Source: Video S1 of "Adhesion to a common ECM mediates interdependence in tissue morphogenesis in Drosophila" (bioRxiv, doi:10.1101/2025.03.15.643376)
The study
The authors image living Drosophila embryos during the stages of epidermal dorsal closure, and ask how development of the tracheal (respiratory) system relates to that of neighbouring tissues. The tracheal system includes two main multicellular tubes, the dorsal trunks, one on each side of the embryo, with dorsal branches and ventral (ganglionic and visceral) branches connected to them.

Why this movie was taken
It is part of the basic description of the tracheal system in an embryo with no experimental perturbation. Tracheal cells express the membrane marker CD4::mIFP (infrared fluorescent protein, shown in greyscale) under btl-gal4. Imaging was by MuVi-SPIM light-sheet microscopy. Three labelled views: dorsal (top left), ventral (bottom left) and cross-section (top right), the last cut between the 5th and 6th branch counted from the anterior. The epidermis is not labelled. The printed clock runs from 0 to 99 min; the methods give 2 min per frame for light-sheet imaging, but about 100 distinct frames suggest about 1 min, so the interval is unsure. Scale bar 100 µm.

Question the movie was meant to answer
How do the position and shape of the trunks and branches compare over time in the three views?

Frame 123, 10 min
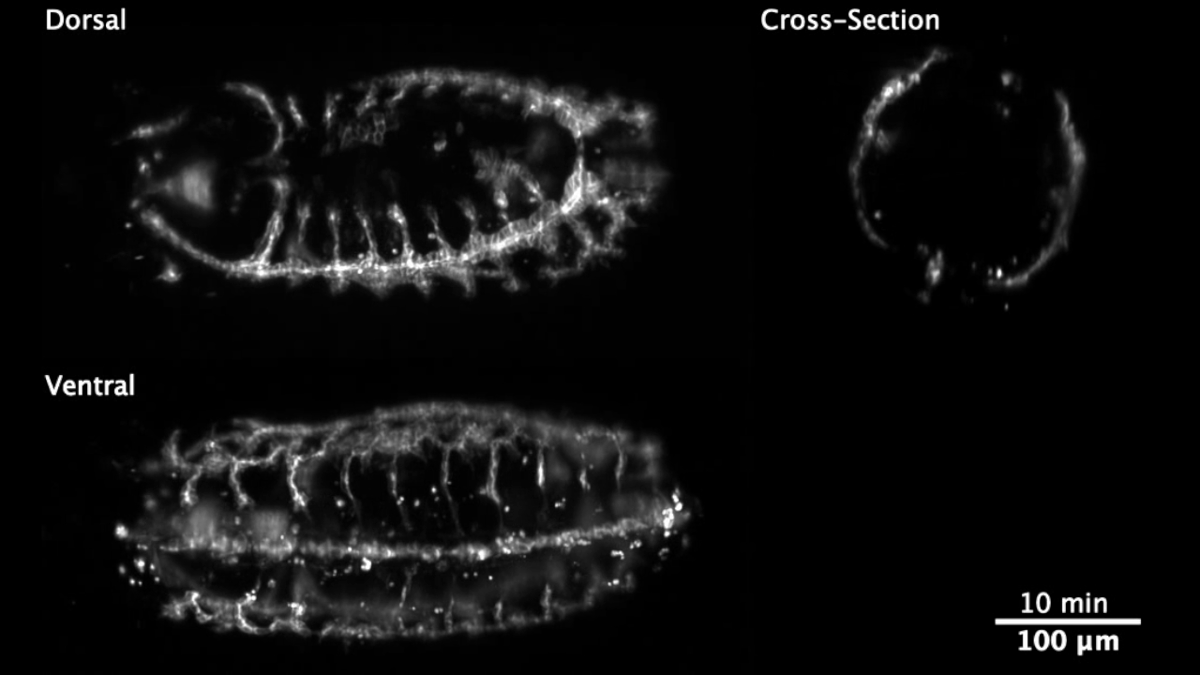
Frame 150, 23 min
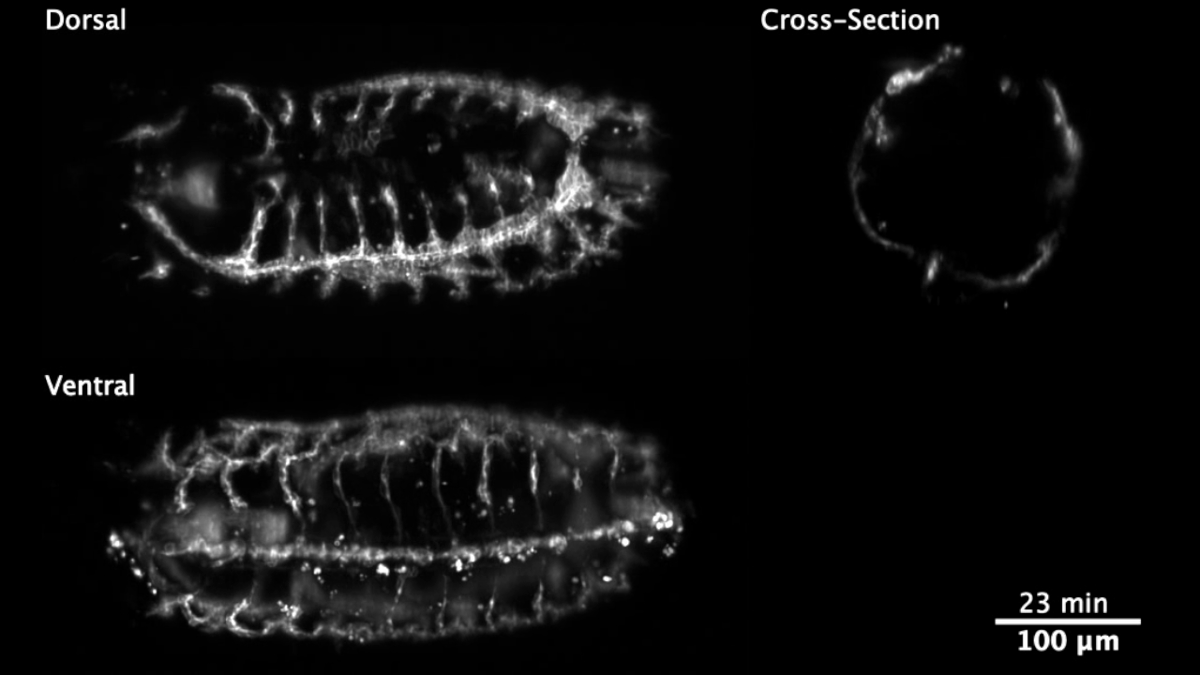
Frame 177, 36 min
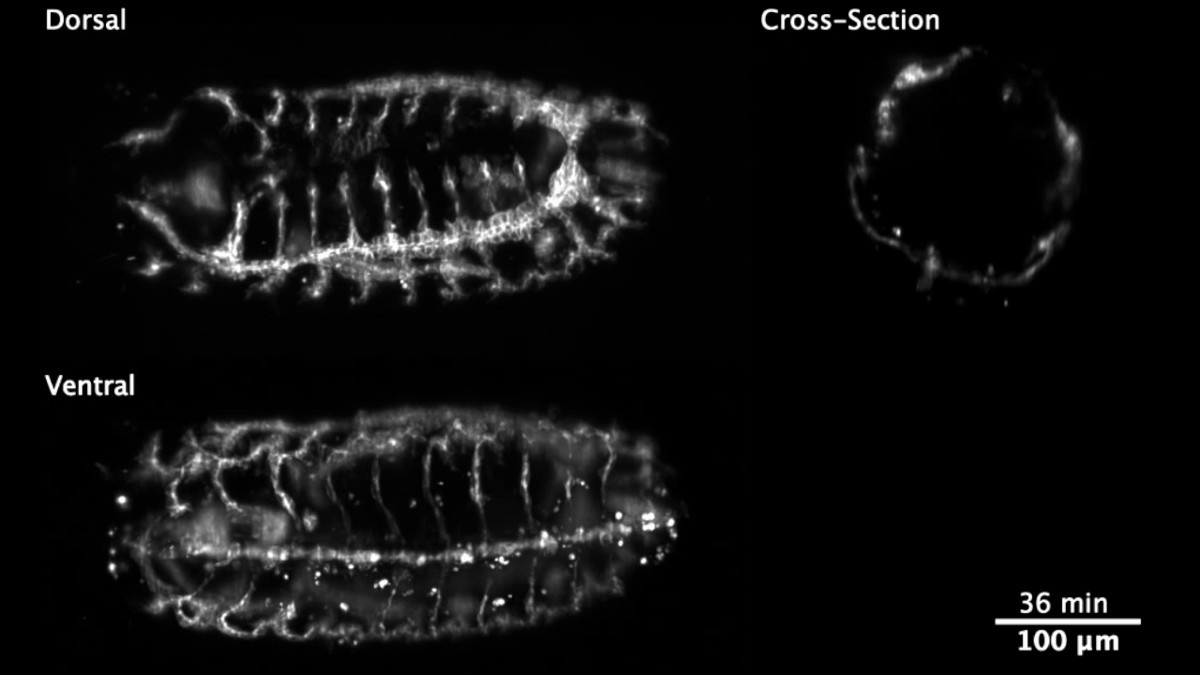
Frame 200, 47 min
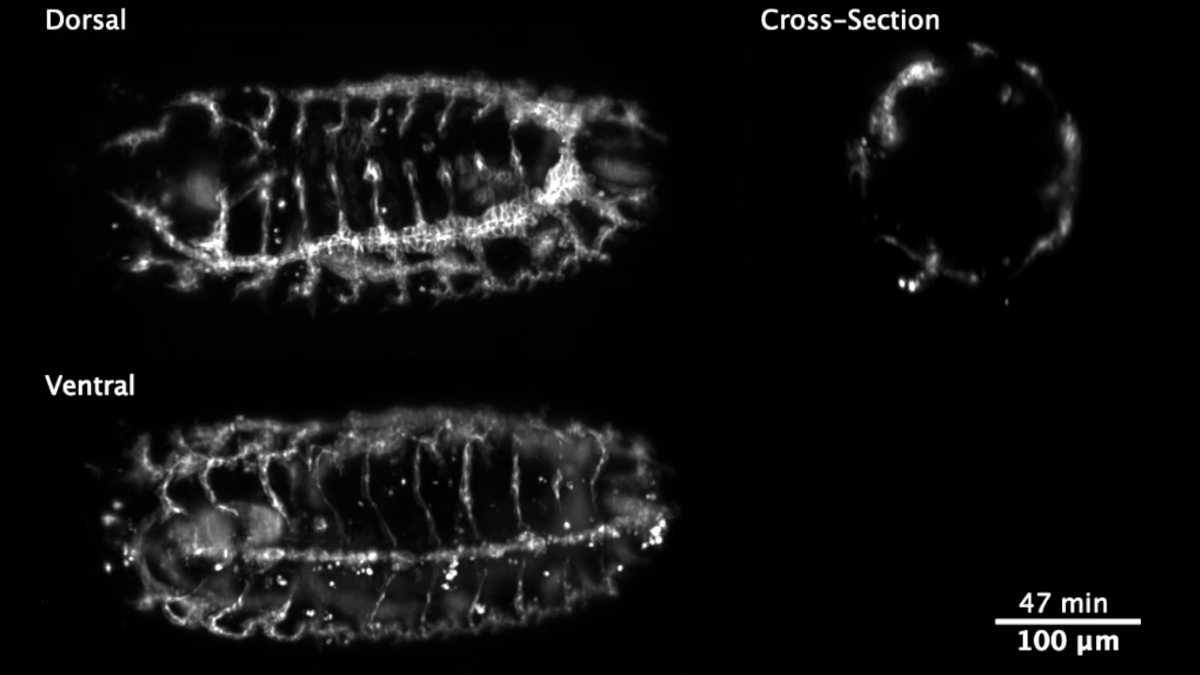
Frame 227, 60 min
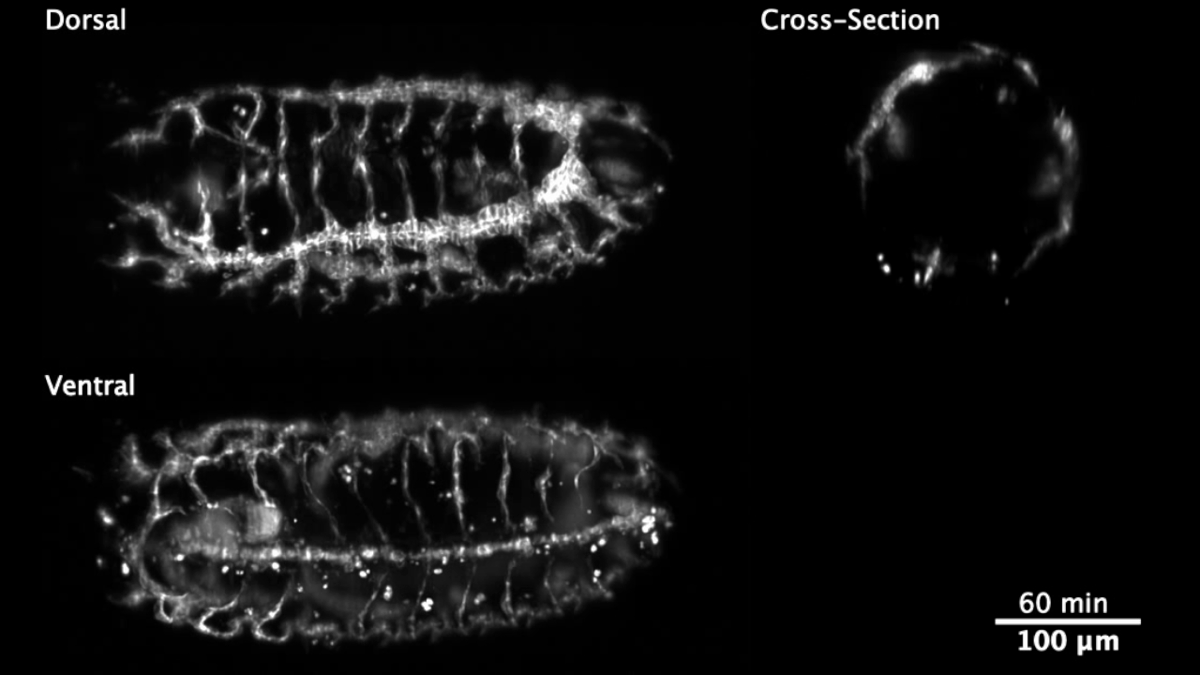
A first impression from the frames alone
A graded headward slide stretches the trachea while the nerve-cord strip shortens. Seen: anterior branch bases slide tens of micrometres headward, mid-body ones less, and the caudal trunk ends stay almost in place. The slide outlasts dorsal convergence. Over the same period the ventral midline strip shortens from both ends, so two labelled tissues in the same segments deform in opposite axial directions. Established: head involution and nerve-cord condensation both occur near this stage. Inference: the trunks are being stretched from the front against a posterior anchor, independently of the dorsal pull. Ganglionic branches, which connect the two systems, would then be sheared, matching their increasing slant.

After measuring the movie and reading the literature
Fly airway lengthens headward while nerve cord shortens
In one fly embryo, the visible main airway tube lengthened by about a quarter along the body while the strip marking the nerve cord shortened from its tail end; both movements are already described in print, and what drives them was not tested here.

The cause of the headward slide was not tested: no movie opened blocks head involution or nerve-cord condensation, no trunk was cut, and this embryo has no epidermal label. What follows is displacement.

In this one unperturbed embryo the near-side tracheal trunk lengthens along the head-tail axis while moving dorsally. All 10 points from the first branch base to the caudal end shift headward in a linear series, from 65 um to 14 um, which is 24% axial lengthening. Dorsal convergence almost stops in the last quarter, yet the slide continues at two-thirds of its early rate.

Several measurements narrow the first reader's account. Ahead of the first branch the shift is smaller: 22 um here and 4 um in Video S3, so the region in front shortens, which does not favour a pull from the front. The anterior-half arc falls in the last quarter. Ventral branches are nearly ungraded, 44-65 um except at the tail, with the two sides disagreeing at one position. The midline strip shortens from the tail end, not equally from both: all 5 reliable anterior tracks moved 8 um or less, all 6 reliable posterior tracks moved headward 43-59 um, but most strip tracks failed the error check.

The trunk gradient recurs in 2 of 3 other movies measured: S3, possibly the same embryo, and the S9 control. The S8 control shows no clear trunk gradient. In S9, 33 epidermal marks off the trachea share the gradient, although the trunk leads them by about 5 um; S8's noisy epidermal samples do not match its trachea. Joint elongation of trunk and epidermis is therefore the best reading, at about 65%, resting on one embryo for the epidermis.

The source paper already says that 'the epidermis and the tracheal system elongate towards the anterior part of the embryo' during head involution, and Figure 1A''-B'' displays the shift unmeasured. Tail-to-head cord shortening is known (PMC10390342). Figures 5 and 6 and the supplementary PDF were not opened. What is left is a side-by-side measurement in one embryo and the implied displacement of anterior ganglionic branch bases relative to the cord; branch slant and load were not measured.

Figure 1's 120 min panel resembles clock 57-60 min by eye, so the printed clock probably understates time twofold.

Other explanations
1. Trunk pulled from the front against a caudal anchor, independently of the epidermis (about 10%). For: caudal points move least; trunk leads epidermis by about 5 um in S9. Against: tissue ahead of the first branch moves less than the trunk behind it, and epidermis shares the gradient in S9. Tension not measured.
2. Intrinsic tube elongation as the main cause (about 15%; may also contribute under the leading reading). For: known process (abstracts only); the region ahead is compressed, as a pushing tube might do. Against: does not by itself explain the epidermal gradient.
3. Projection or tracking error as main cause (about 7%). For: views are projections and the tube moves around a curved body; S8 shows no clear gradient. Against: lateral S3 also shows +11% arc, 230 -> 256 um.
4. Drift (about 3%). For: some 12 um early shift is common to trunk points. Against: uniform drift cannot give a 50 um gradient or the opposite strain in the strip.
Separate question, shear of ganglionic branches: anteriorly bases moved 44-65 um and the strip 8 um or less; posteriorly both moved about 43-59 um. Relative shear is thus anterior only. Slant angles and load were not measured.

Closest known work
Nearest: the source paper, preprint and PMC13260368 (opened in part). Same: anterior elongation of trachea with epidermis during head involution. Left over: the displacement profile.
PMC10390342 (opened by keyword passages). Same: cord shortens tail to head in a rapid first phase from stage 15, linked to collagen IV. Left over: comparison with trachea, absent from the passages returned.
PMC9905486 (cord architecture; not opened); PMC5517075, PMC6283610, PMC4728308 (tube elongation; not opened).
What remains new is only a side-by-side measurement in one embryo.

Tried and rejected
Full-resolution flow gave no output; half resolution used. Brightness threshold for strip ends was indecisive. Epidermal channel of S9 first sampled on the trunk, then repeated off the trachea, since E-cadherin also appears to mark the tracheal lumen; the same repeat was not done for S8, whose result disagrees. Vitelline registration not possible. A last literature query and further reading of PMC10390342 were refused at the call limit, as is any test asked for at review.

